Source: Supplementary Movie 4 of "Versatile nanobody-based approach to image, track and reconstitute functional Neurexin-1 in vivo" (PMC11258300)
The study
The authors put a small peptide tag (ALFA tag) in the intracellular part of the fly synaptic adhesion protein Neurexin-1 (Nrx-1). A nanobody that binds the tag is expressed inside cells, and they use it to study where Nrx-1 is and what it does in larval neurons.

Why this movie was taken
It is part of the live imaging of tagged Nrx-1 and is a close-up of Movie 3, described as the proximal regions of motor neurons in a dissected third-instar larva. The motor neuron driver BG380-Gal4 expresses ALFA-tagged Nrx-1 (UAS-Nrx-1-AT) and the nanobody fused to red fluorescent mScarlet (UAS-Nb-mScarlet). A temperature-sensitive repressor (tub-Gal80ts) limits expression, to reduce background from unbound cytosolic nanobody. The companion control carries untagged Nrx-1. One greyscale panel, taken to be mScarlet; single-plane time series, one frame every 5 s for about 10 min, clock 0 to 595 s. Scale bar 10 µm. The legend says two-photon; the methods describe a confocal for the nerve cord, so the microscope is unsure.

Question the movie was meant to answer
How is the mScarlet signal distributed in these neurons, and does its distribution change over time?

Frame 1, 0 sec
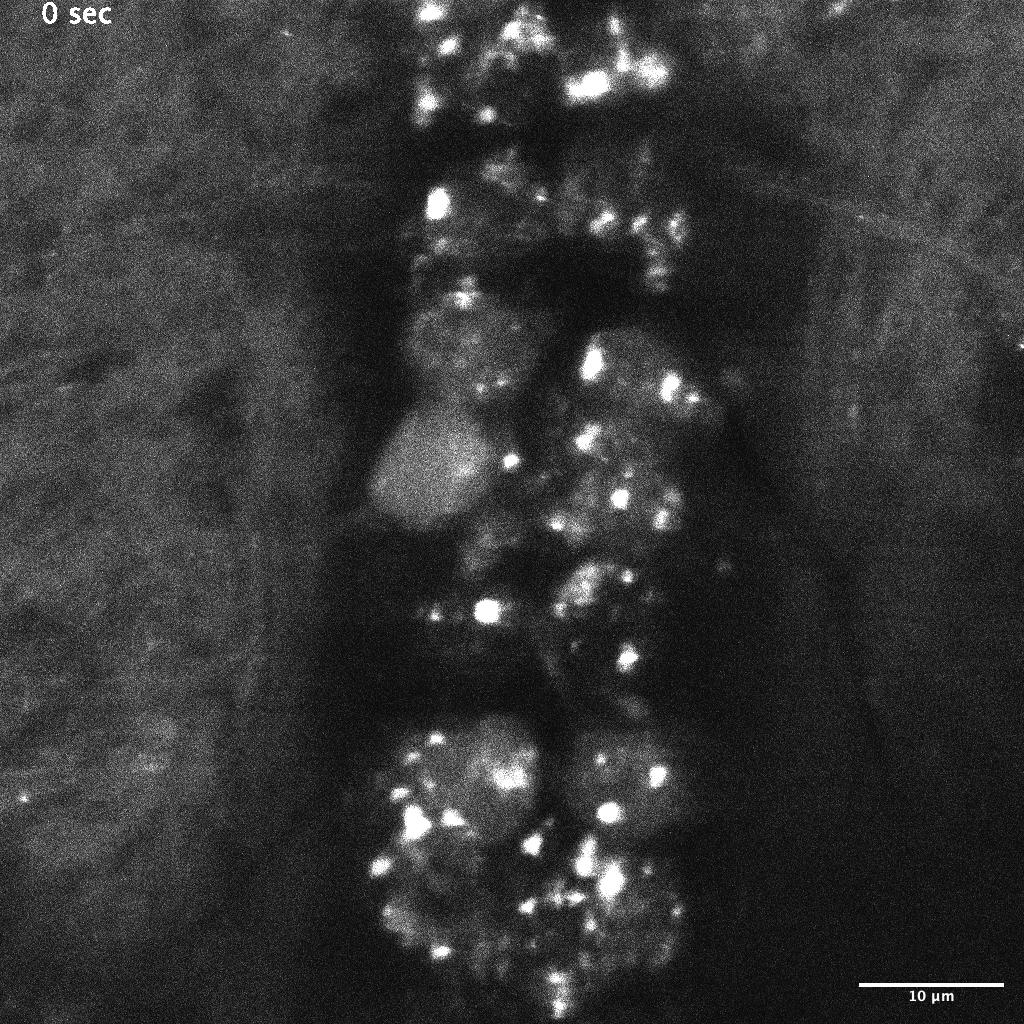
The frame shows a paired column of neuronal cell bodies, each about 8–10 µm across, probably motor neurons along the midline of the ventral nerve cord. Neurexin-1 is a single-pass membrane protein that works largely at presynaptic terminals. As a membrane protein, it is made at the ER in the soma, passes through the Golgi and leaves in vesicles that motors carry down the axon. Because its tag faces the cytosol, the nanobody-mScarlet can bind it on any of these membranes; unbound nanobody simply fills the cell. The recording asks where the tagged pool sits and whether it moves.

At the start, most somata concentrate mScarlet in bright puncta over a faint cytosolic haze, several per cell and often near the cell edge. In the companion control with untagged Nrx-1, somata glow almost evenly with only rare specks, so the puncta depend on the tag. Many are 1–2 µm across, too large for single transport vesicles, so they are probably Golgi units, endosomes or lysosomes, or clusters of carriers; overexpressed aggregates are also possible, and no organelle marker decides. One soma glows almost evenly with few puncta, like the control cells, as expected if nanobody outnumbers tagged Nrx-1 there. The dim tissue on either side is neuropil, where neurites carry a weak, probably unbound nanobody signal, a thin process and a few small specks that could be carriers. A single frame cannot show which puncta move.

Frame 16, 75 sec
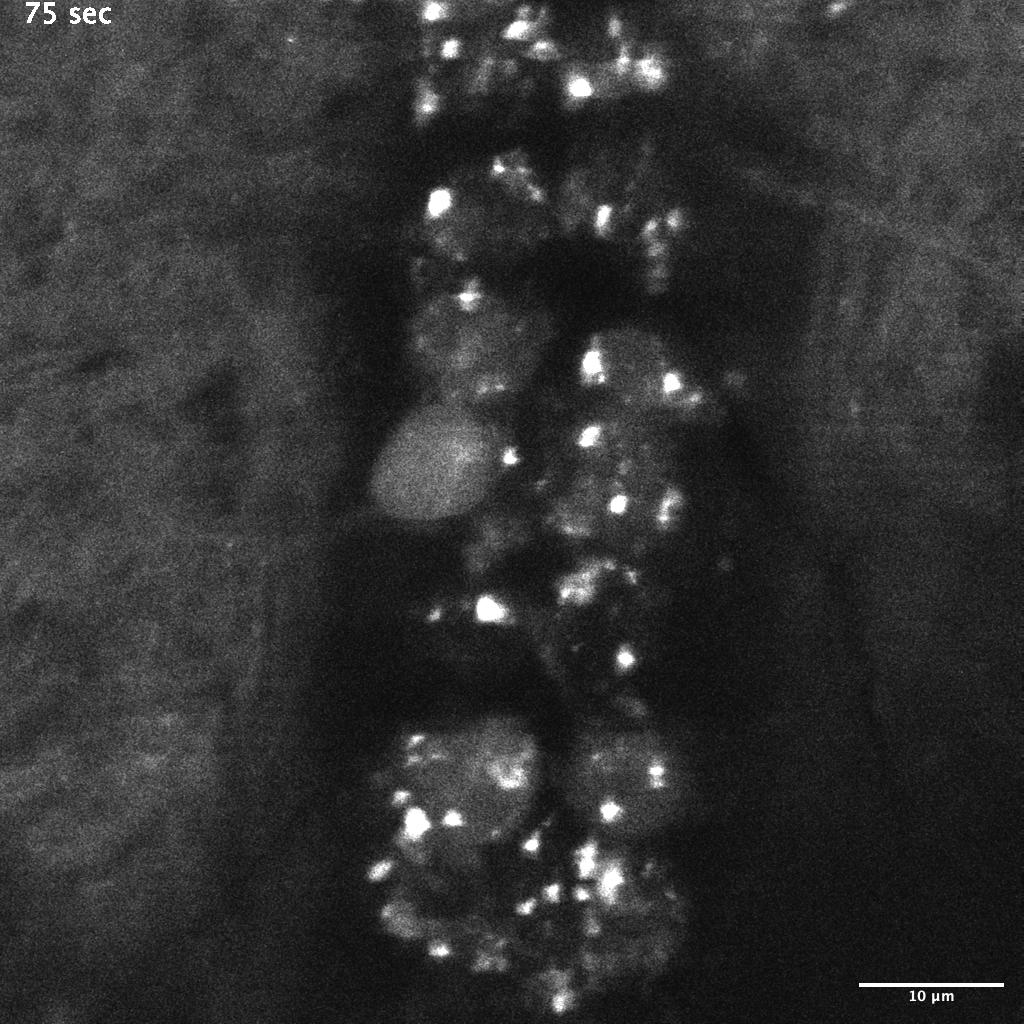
The somata hold most of their tagged pool in nearly stationary compartments, while small carriers already travel in the neuropil beside them. Over 75 s most large puncta stay in the same place within their cells, shifting by about a micrometre or less, so they behave like anchored organelles or aggregates, not cargo on a long run.

The carriers are much smaller and dimmer. On a thin process lateral to the upper somata, two specks of mScarlet run toward the column one behind the other; the leading one covers about 5.5 µm between 35 and 65 s, roughly 0.2 µm/s. Bright, slow retrograde vesicles carrying another fly adhesion protein, Neuroglian, move at 0.2–0.4 µm/s [PMC5570280], so this pace fits tagged membrane on motors. On the opposite side a speck hovers, then slides about 1.6 µm outward and leaves the field by 50 s, so the movement is not all one way. Without traced cell bodies, inward cannot be equated with retrograde.

In the large soma of the lower pair, small puncta near the edge change position and number, and in its partner one bright punctum resolves into two touching spots by 75 s. That could be fission, two neighbours separating, or a tilt through the focal plane. The evenly glowing soma forms no bright puncta, which fits a mostly unbound nanobody pool.

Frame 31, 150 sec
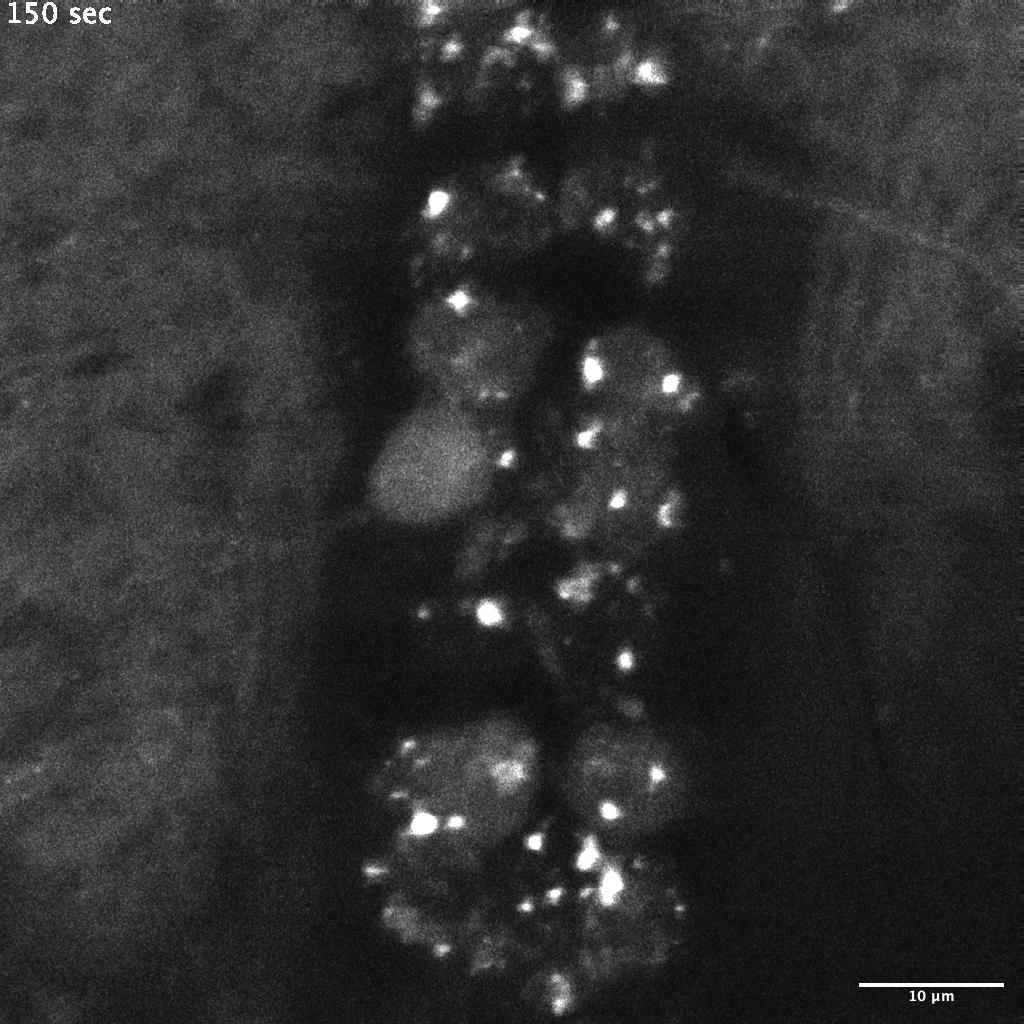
The somata keep their tagged pool in place for another 75 s, while a carrier in the neuropil shuttles back and forth. Lateral to the column, one mScarlet speck moves about 2 µm toward the midline between 90 and 120 s, hesitates, then retraces nearly the same path by 150 s. A reversal on one line suggests a small tagged vesicle or endosome pulled in turn by opposing motors, or switching between microtubules, and it is hard to explain by focus alone. Net progress is close to zero, so motility does not mean delivery here.

In the somata, the largest puncta again stay within about a micrometre of their earlier sites, so most of the bright mScarlet still behaves as anchored organelles or aggregates. In the large soma of the lower pair, the small puncta along the outer edge brighten, fade and regroup. Short motor-driven steps, passive jostling in crowded cytoplasm or movement through the focal plane could each do this, and 5 s sampling cannot separate them.

The doublet in the partner soma looks like a single elongated spot again within about half a minute. That argues against lasting fission and favours adjoining compartments or a change in tilt or focus. The evenly glowing soma still forms no bright puncta, and no sustained export from the cell bodies is visible.

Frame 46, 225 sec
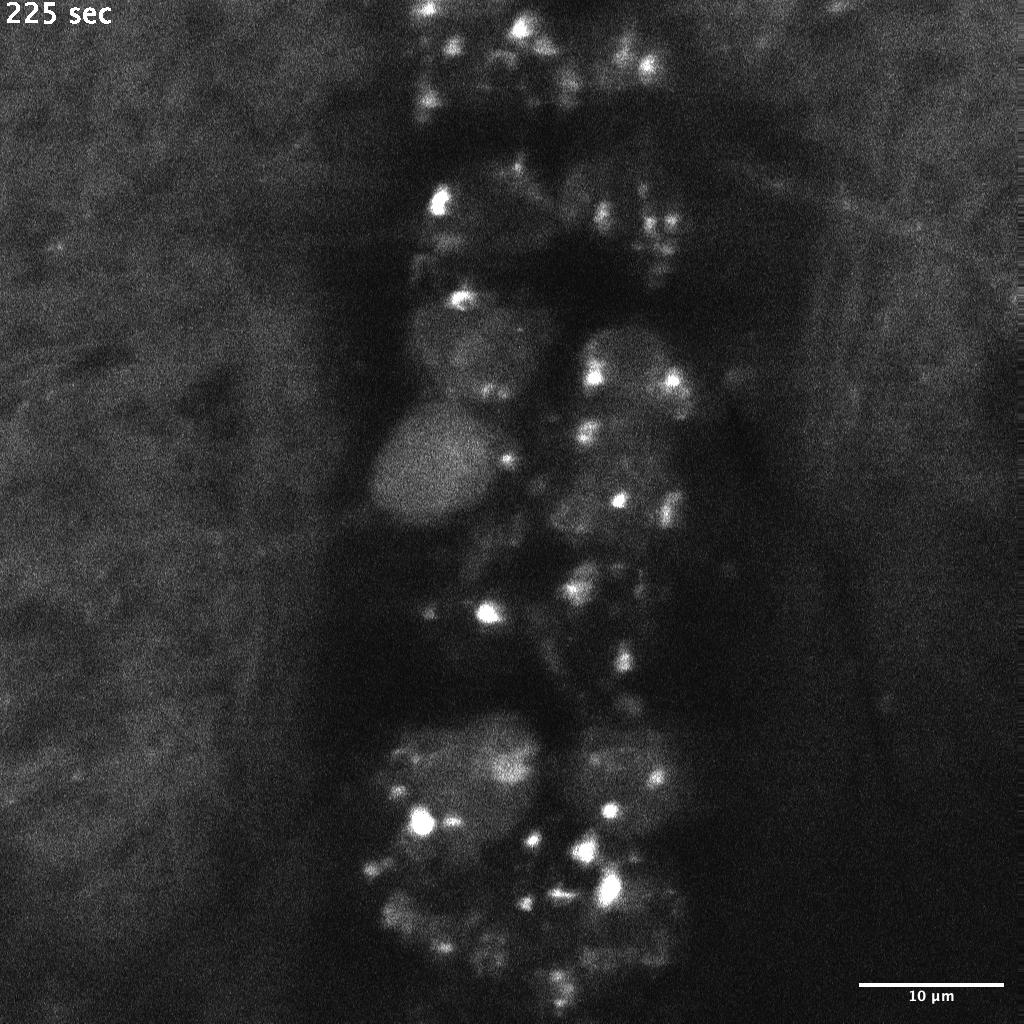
The somata still hold most of their tagged pool in anchored compartments, with the brightest puncta within about a micrometre of their sites at 150 s. Remodelling is confined to smaller structures. In the large soma of the lower pair, the separate spots along the outer edge look like a short, bent thread at about 190–200 s, then fade to a weaker trace by 225 s, while a spot just below stays distinct. Tagged membrane may have briefly formed a tubule, as endosomes and Golgi often do, but a row of vesicles lying in the plane would look the same.

In the lateral neuropil a carrier sets off again on the path used earlier: a small mScarlet speck advances nearly 2 µm toward the column between 205 and 215 s, at about 0.2 µm/s, before it becomes too faint to follow.

Several puncta in the upper somata and the middle of the column are dimmer at 225 s. The evenly glowing soma also dims, by about 12% since 150 s and a quarter since the start, without shrinking. Bleaching of nanobody-mScarlet is therefore probably under way throughout the tissue. Puncta that fade faster than this need something more, such as a small shift out of the focal plane or local loss of tagged membrane. No punctum can be followed out of a soma.

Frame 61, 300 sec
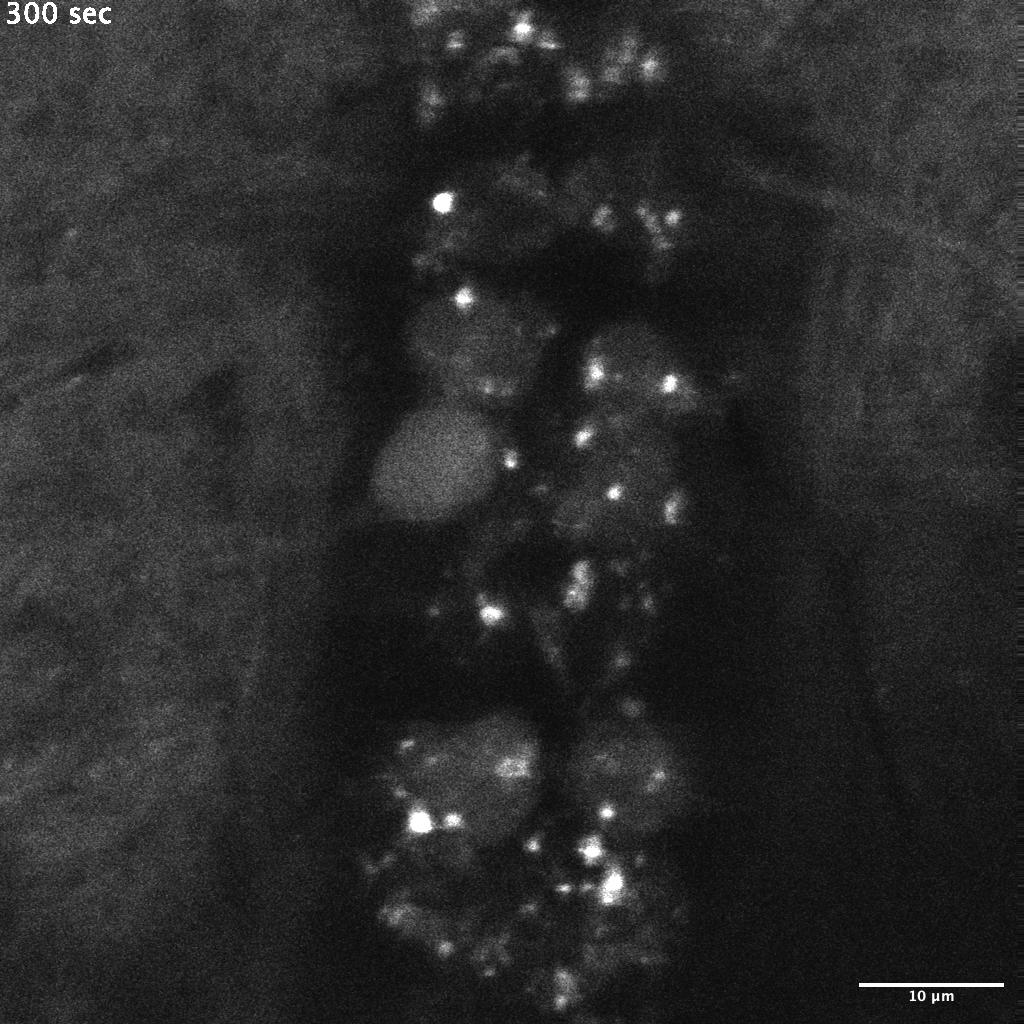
The somata still keep most of their tagged pool in anchored compartments halfway through the recording, while a carrier in the lateral neuropil runs toward them and turns back. A small mScarlet speck moves about 5 µm toward the column between 235 and 255 s, roughly 0.25 µm/s. A speck near the same place at 270–275 s then steps outward by about 1.5 µm at 285 s or just before; if it is the same carrier, it has reversed, as expected of membrane bound to motors of opposite direction.

Within the column, the clearest remodelling is among the small puncta just below the lower pair. There a short bar of mScarlet widens into adjoining spots at about 250 s, thins to a beaded line at about 260 s, and is separate spots again from about 265 s, while the larger compartments beside it stay bright. Tagged membrane could have been drawn into a tubule and broken up, or a few vesicles could have regrouped and partly left the plane. The bar lies along the likely scan lines, so motion during scanning could also stretch it.

One punctum in the middle of the column dims strongly and stays weak, with no visible departure track, so loss of focus added to general fading is likelier than transport. The evenly glowing soma again forms no puncta. Net export from the somata remains undetected.

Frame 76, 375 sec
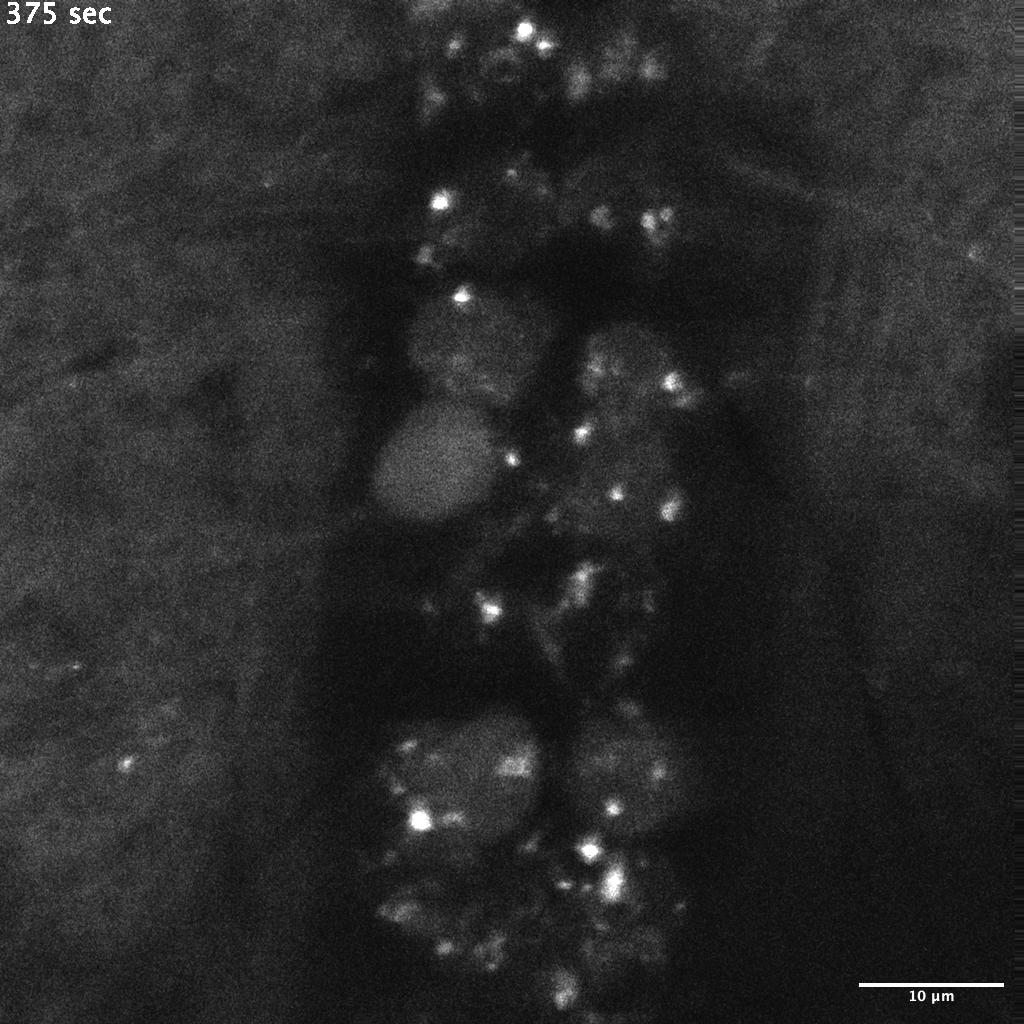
Carriers make long, directed runs through the lateral neuropil, while the somata keep most of their tagged pool anchored. Beside the lower pair, a compact mScarlet punctum enters at 345 s and can be followed toward the column until 375 s, covering about 8 µm at close to 0.3 µm/s. On the same side, level with the upper somata, another speck probably makes a similar run of about 8 µm between 330 and 355 s, then halts; neighbouring specks make its early frames less certain. These paths are too long and steady for diffusion or drift, and the pace matches slow, bright retrograde vesicles of the adhesion protein Neuroglian in other fly neurons (0.2–0.4 µm/s) [PMC5570280]. They are probably tagged vesicles or endosomes on motors. Both head toward the midline, but without traced neurites this does not tell retrograde from anterograde. A further speck on the opposite side stays near one site, so not all are travelling.

In the large soma of the lower pair, the punctum beside the brightest one alternates between round and stretched, suggesting a flexing compartment or changing tilt rather than lasting fission. In a soma farther up, one edge punctum fades abruptly after 360 s with no exit track, so loss of focus is likelier than export.

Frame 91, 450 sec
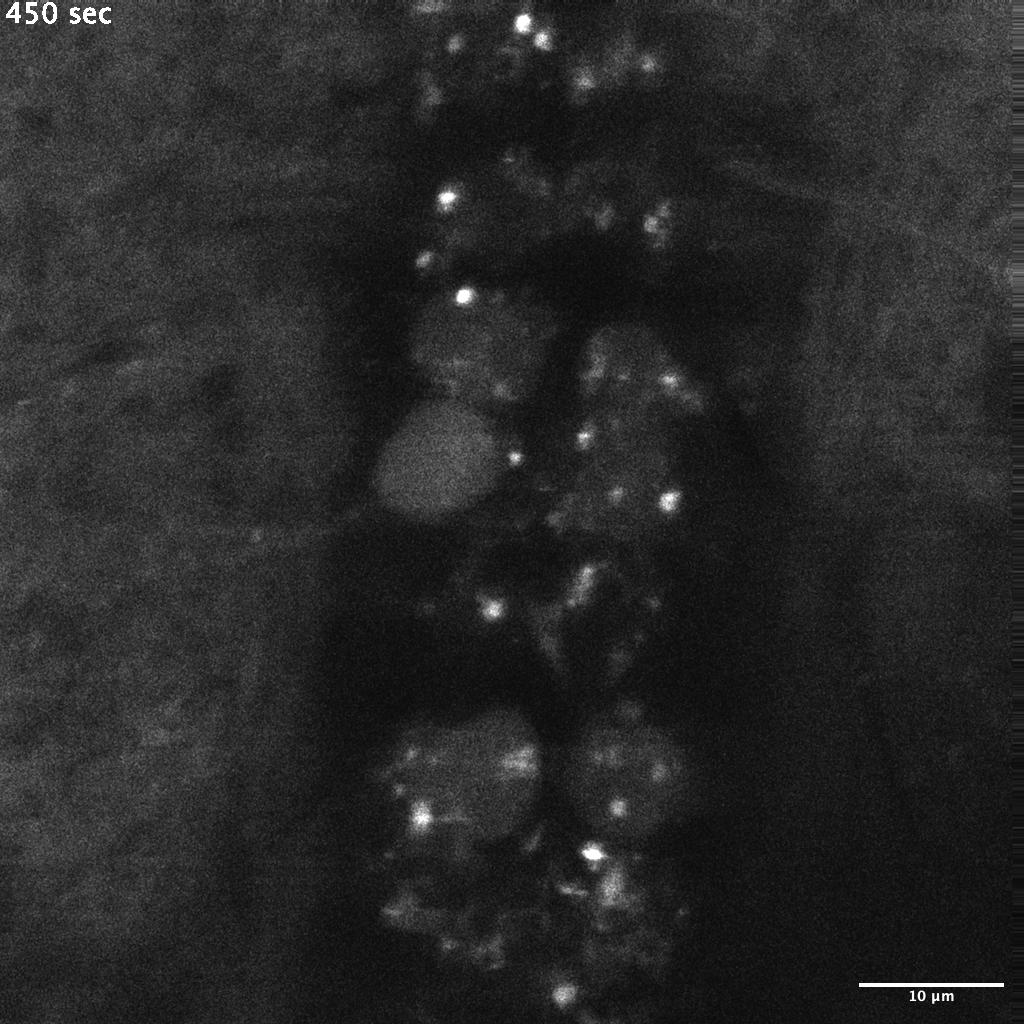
The somata continue to hold their large tagged compartments in place, while the carriers beside them stop. The punctum that ran inward next to the lower pair slows after 375 s, creeps less than a micrometre farther, and fades by about 390 s, as if it paused and then left the focal plane. A thin process, probably a neurite, runs laterally from near the evenly glowing soma. By about 405 s an mScarlet speck settles on it, about 8 µm from that soma, and holds within half a micrometre through 450 s. This carrier is paused or tethered; stop-and-go movement is usual for membrane cargo.

In the large soma of the lower pair, the arm beside the brightest punctum dims and narrows from a blob to a faint thread by about 410 s and stays weak through 450 s. Tagged membrane may be stretching into an endosomal or Golgi tubule, or the arm may be leaving the plane. Below its partner, one bright compartment fades to a diffuse patch, but a neighbour stays bright. Elsewhere some puncta dim while one at the edge of a mid-column soma brightens, so local movement through focus adds to the general fading, which the evenly glowing soma also shows.

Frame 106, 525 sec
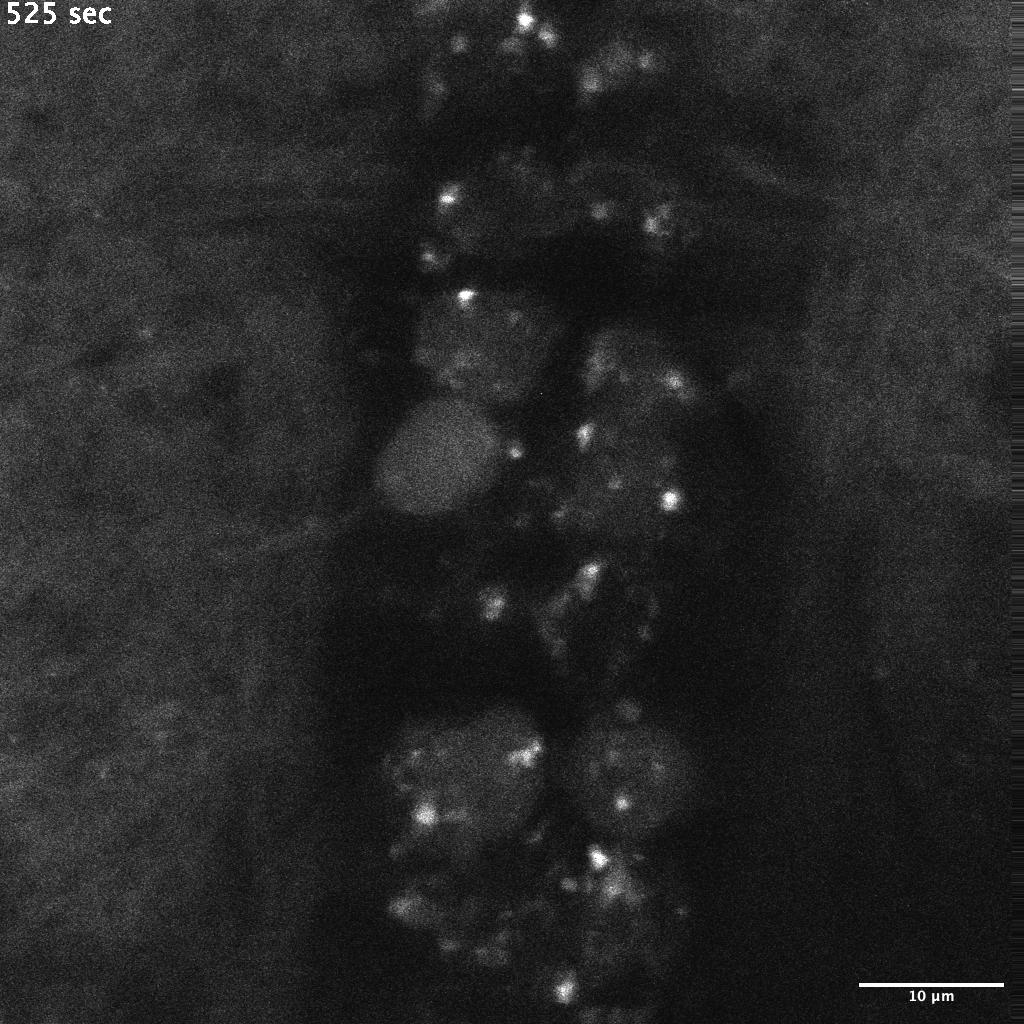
The carrier paused on the lateral neurite resumes transport and moves toward the evenly glowing soma. It leaves its site after 460 s, and its speck of mScarlet can be followed through successive frames to a new site about 4 µm nearer the soma by 485 s, at about 0.15 µm/s on average. It then holds there, faintly, through 525 s. A pause, a short directed run and another pause are what a motor-bound vesicle or endosome does, and a change of focus would not displace it along the process. If the process belongs to that soma, the run is retrograde; the link is not traced.

The somata still hold their large tagged compartments in place, with remodelling in one of them. In the large soma of the lower pair, the broad mScarlet patch at the edge facing its partner draws into an oblique, lumpy band by about 500 s and is more compact and brighter by 525 s. Because the change builds over several frames within one site, it probably reflects Golgi or endosomal membrane rearranging, though a slow tilt into the focal plane could mimic it. On the opposite side of that soma, the thin arm broadens by 490 s, narrows at 500 s and is faint at 525 s, so its earlier narrowing was part of a reversible fluctuation.

